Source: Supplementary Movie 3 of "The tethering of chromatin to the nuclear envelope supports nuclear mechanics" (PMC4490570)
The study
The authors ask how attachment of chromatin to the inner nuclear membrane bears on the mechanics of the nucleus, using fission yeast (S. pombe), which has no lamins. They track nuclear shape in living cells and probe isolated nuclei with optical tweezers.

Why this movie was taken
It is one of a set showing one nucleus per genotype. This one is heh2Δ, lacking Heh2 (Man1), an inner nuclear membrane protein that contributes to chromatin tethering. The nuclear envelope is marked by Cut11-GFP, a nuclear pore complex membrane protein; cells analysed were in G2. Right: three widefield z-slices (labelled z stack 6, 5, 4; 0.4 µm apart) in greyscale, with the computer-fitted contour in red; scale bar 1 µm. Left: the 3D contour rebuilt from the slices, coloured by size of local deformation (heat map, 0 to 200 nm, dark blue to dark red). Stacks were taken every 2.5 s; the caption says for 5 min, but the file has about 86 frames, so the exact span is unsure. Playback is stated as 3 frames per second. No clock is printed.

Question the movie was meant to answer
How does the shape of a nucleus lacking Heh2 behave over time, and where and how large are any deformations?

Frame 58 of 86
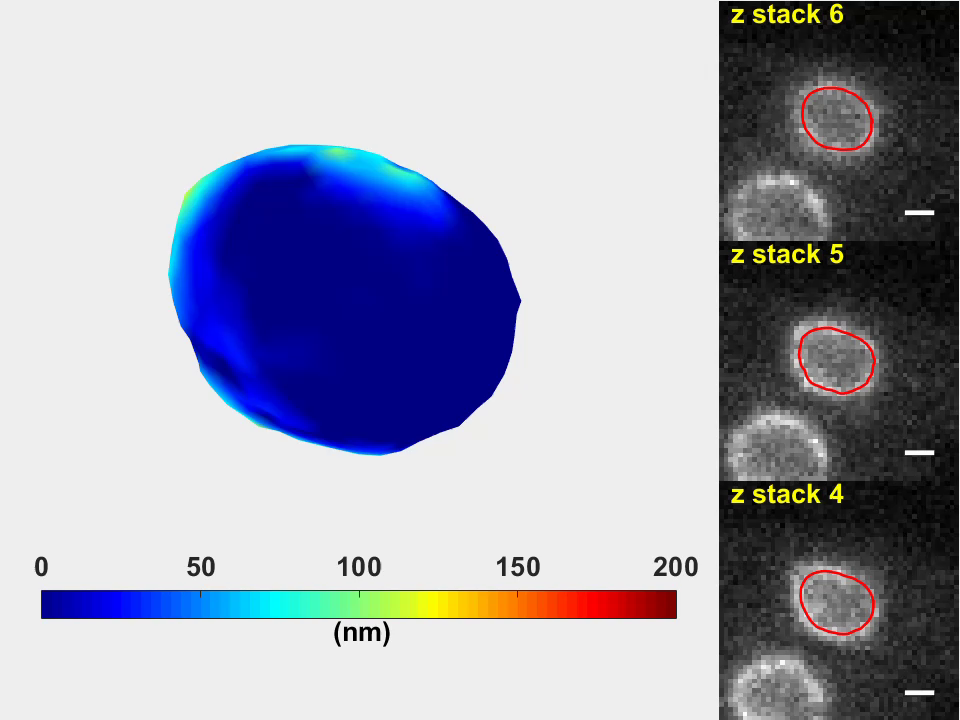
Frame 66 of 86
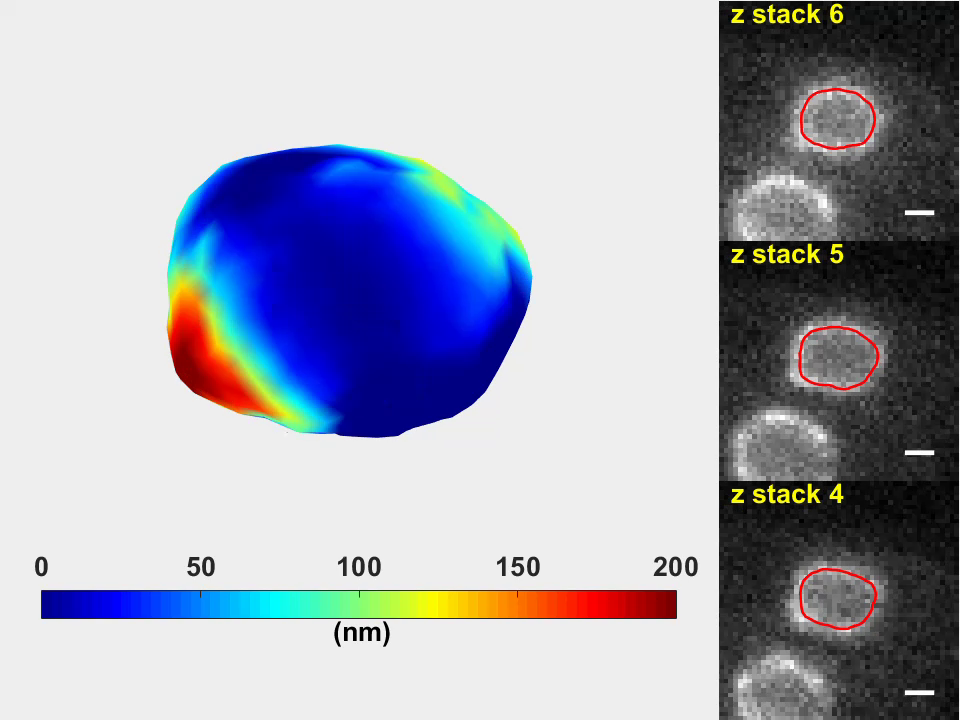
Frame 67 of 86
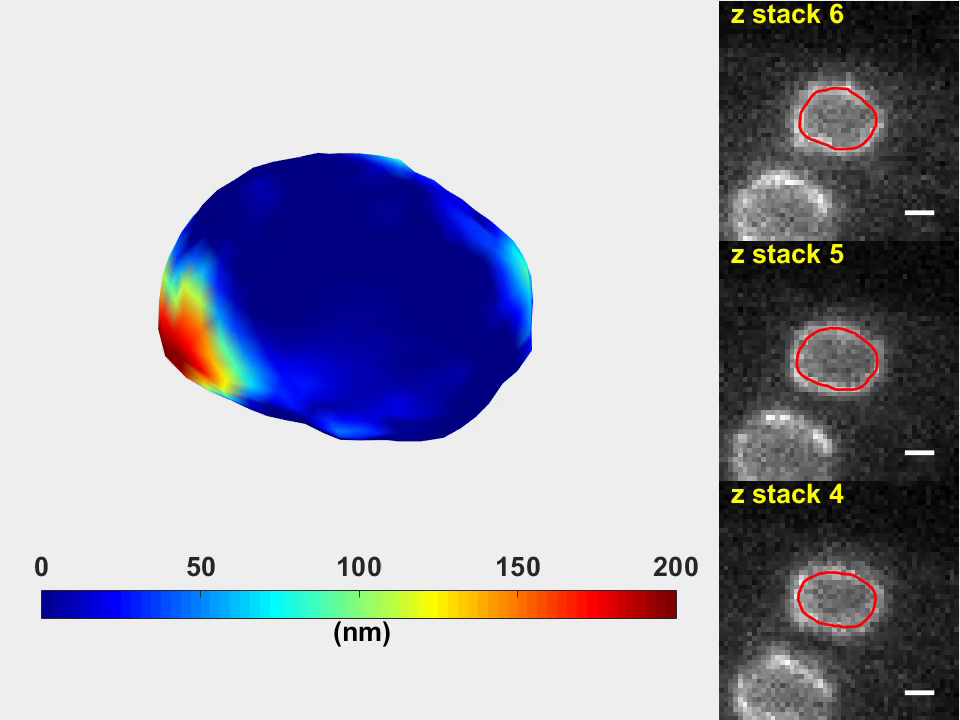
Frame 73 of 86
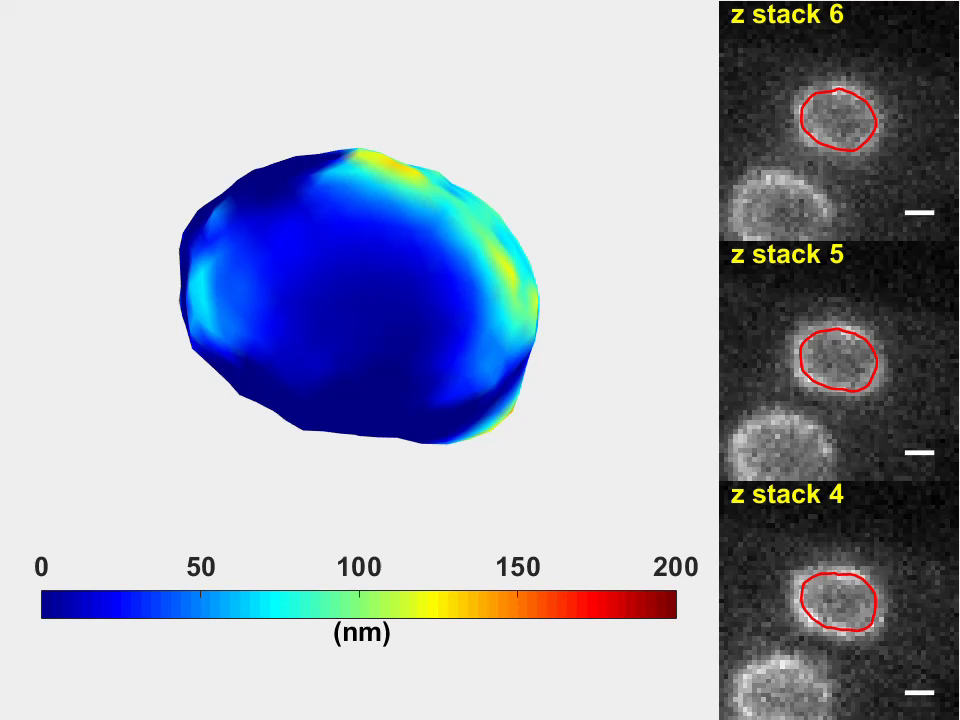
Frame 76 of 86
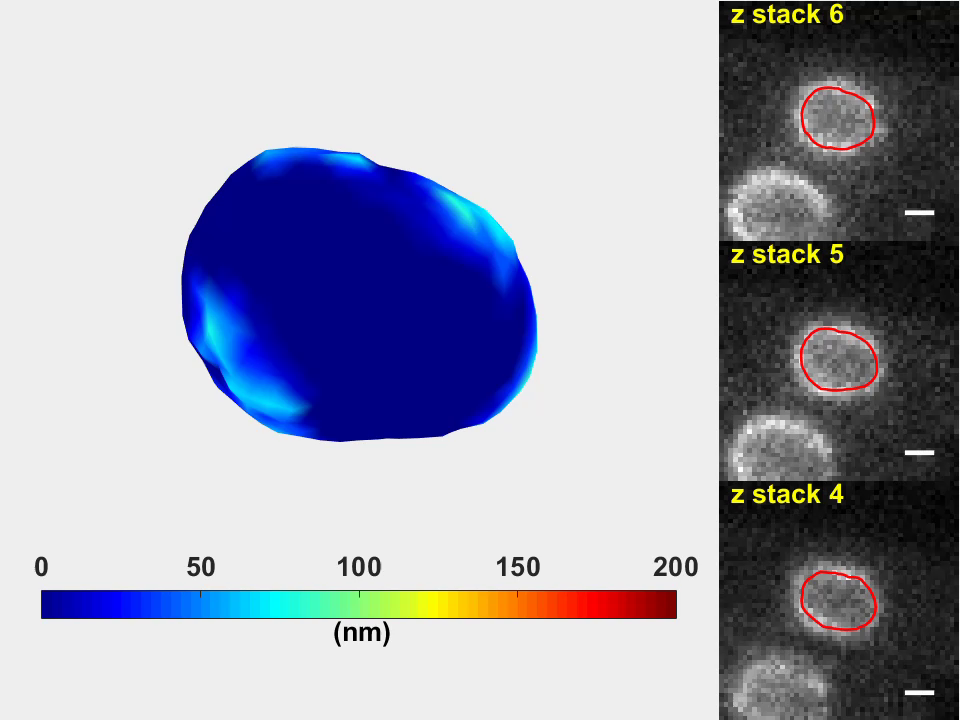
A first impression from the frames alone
The envelope holds an angular corner for about 17-20 s, eases slowly, then drops in one step. Frames show the shoulder near the top of the scale (about 200 nm, perhaps clipped) at frames 63 and 66. It is narrower but still 190-200 nm at frame 67, about 165 nm at frame 69 and about 30-35 nm at frame 70. The Cut11-GFP rim shows the corner too, so it is not only a contour-fit effect, although displacement inflates the early scores. A corner held by a point load with a sudden end looks different from the broad one-frame bands elsewhere. Established from other work: interphase microtubules load the envelope, notably at the spindle pole body, and losing chromatin tethers slows recovery. Inference: this could be a pulled or pushed attachment site that lets go, or a patch where membrane has parted from chromatin and then re-engages. The brief return at frame 71 (about 110-120 nm) would suit a site that can be reloaded. The wild-type movie also holds one site above 100 nm for about 22 s, so the duration alone is not mutant-specific.

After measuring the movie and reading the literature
Nuclear bulge whose sudden release is mostly display
In one yeast nucleus lacking a chromatin-tethering protein, one shoulder bulges for about 20 seconds together with the opposite side and then settles back; the flat plateau in the colour map is not in the outline itself, and whether the end was sudden or spread over about 10 seconds depends on how it is measured.

The reader saw one shoulder of a heh2-delta nucleus stay near the top of the colour scale for about 20 s and then go dark in one frame, and suggested an attachment site that lets go. Nothing here labels microtubules, the spindle pole body or chromatin, so that cause cannot be tested. This is one event in one nucleus.

The map does behave as described: 9 frames above 100 nm (61-69), then 150 to about 33 nm. The outline does not hold a plateau. Red contours, re-centred, climb from -59 nm at frame 60 to 115-140 nm at 65-68. The raw Cut11-GFP rim peaks at 158 nm at frame 66 and declines through 121, 106 and 57 to 27 nm at frame 70. The shoulder's curvature is ordinary for this nucleus, and the opposite pole bulges by about 60-110 nm in the same frames, so it is not a lone corner.

The ending is less clear. For a sudden end: the contour's 87 nm fall at 69-70 is the largest of 85 steps at that site, and the raw rim at the opposite pole falls 148 nm in the same step. Against: the raw rim at the shoulder falls 39 nm, rank 13 of 85, and the contour partly returns at frame 71. A triangle fits rim and contour better than ramp-and-step; simulated steps rarely (1-3%) give such a preference. A quick change of the whole outline remains possible; a local release is not supported.

The map likely adds to the effect, because its origin is a low-pass filtered centroid and the centroid is displaced by up to 190 nm at 61-65. In the heh1-delta heh2-delta movie the map reads 105-174 nm while the re-centred outline is near zero, and its cliff has no matching fall in the outline. My own filter model, however, did not reproduce the map, and rotation of an oval nucleus, which I first favoured, is no better than a random-angle control.

Long holds are not special: 4 of 4 other movies, wild type included, show 7-13 frames above 100 nm; abrupt map endings occur in 2 of 4. The paper already defines, tracks, triangle-fits and drug-tests such fluctuations and reports slower decay in heh2-delta. I conclude that this is a known class of transient deformation, with a display-enhanced plateau and an unproven sudden end.

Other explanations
1. Point-loaded site that lets go in one frame: for, the map cliff, the contour step (largest of 85 at the site), the opposite-pole rim step; against, raw rim at the shoulder shows no special step (rank 13 of 85), triangle preferred in 2 of 3 traces, and both poles change, so it is not a local release. About 0.10. No label to test it.
2. Membrane parts from chromatin and re-engages: nothing specific for it, no chromatin label; two-ended change speaks against. About 0.02.
3. Pure fit, drift or focus artefact: for, centroid displacement up to 190 nm at 61-65, and the map at 58-75 follows fixed-centre displacement better (r 0.73 against 0.59); against, raw rim shows it and the neighbouring nucleus stays within about 10 nm. About 0.07.
4. Rigid rotation of an oval nucleus alone: for, axis swing of about 25 deg; against, no better than the random-angle null and a 42-58 nm residual remains. About 0.06.

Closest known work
PMC4490570 (opened): same class of event, site-tracked rise and decay, MBC-sensitive, slower decay in heh2-delta; what differs is only the ending, described there as triangular. PMC6829894 (opened at passages): review saying microtubules deform the envelope most near the spindle pole body and untethered nuclei recover slowly; no one-step release in the passages read. PMC8015250 and PMC10338514 (search listings only). Left as possibly new: a one-step ending, seen in 1 event, not supported by the raw rim at that site.

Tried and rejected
Neighbour nucleus moving: shift about 10 nm or less. Fit error alone: raw rim agrees, r=0.87. Unusually sharp corner: within the movie's range. Mutant-specific hold: wild type also holds 7 frames. Rotation as the main cause: withdrawn, not above the random-angle null. Reconstructing the map from a low-pass centroid: failed at all cut-offs. Slice-averaged registered rims show the shoulder at 62-69 and its loss at 70-78.

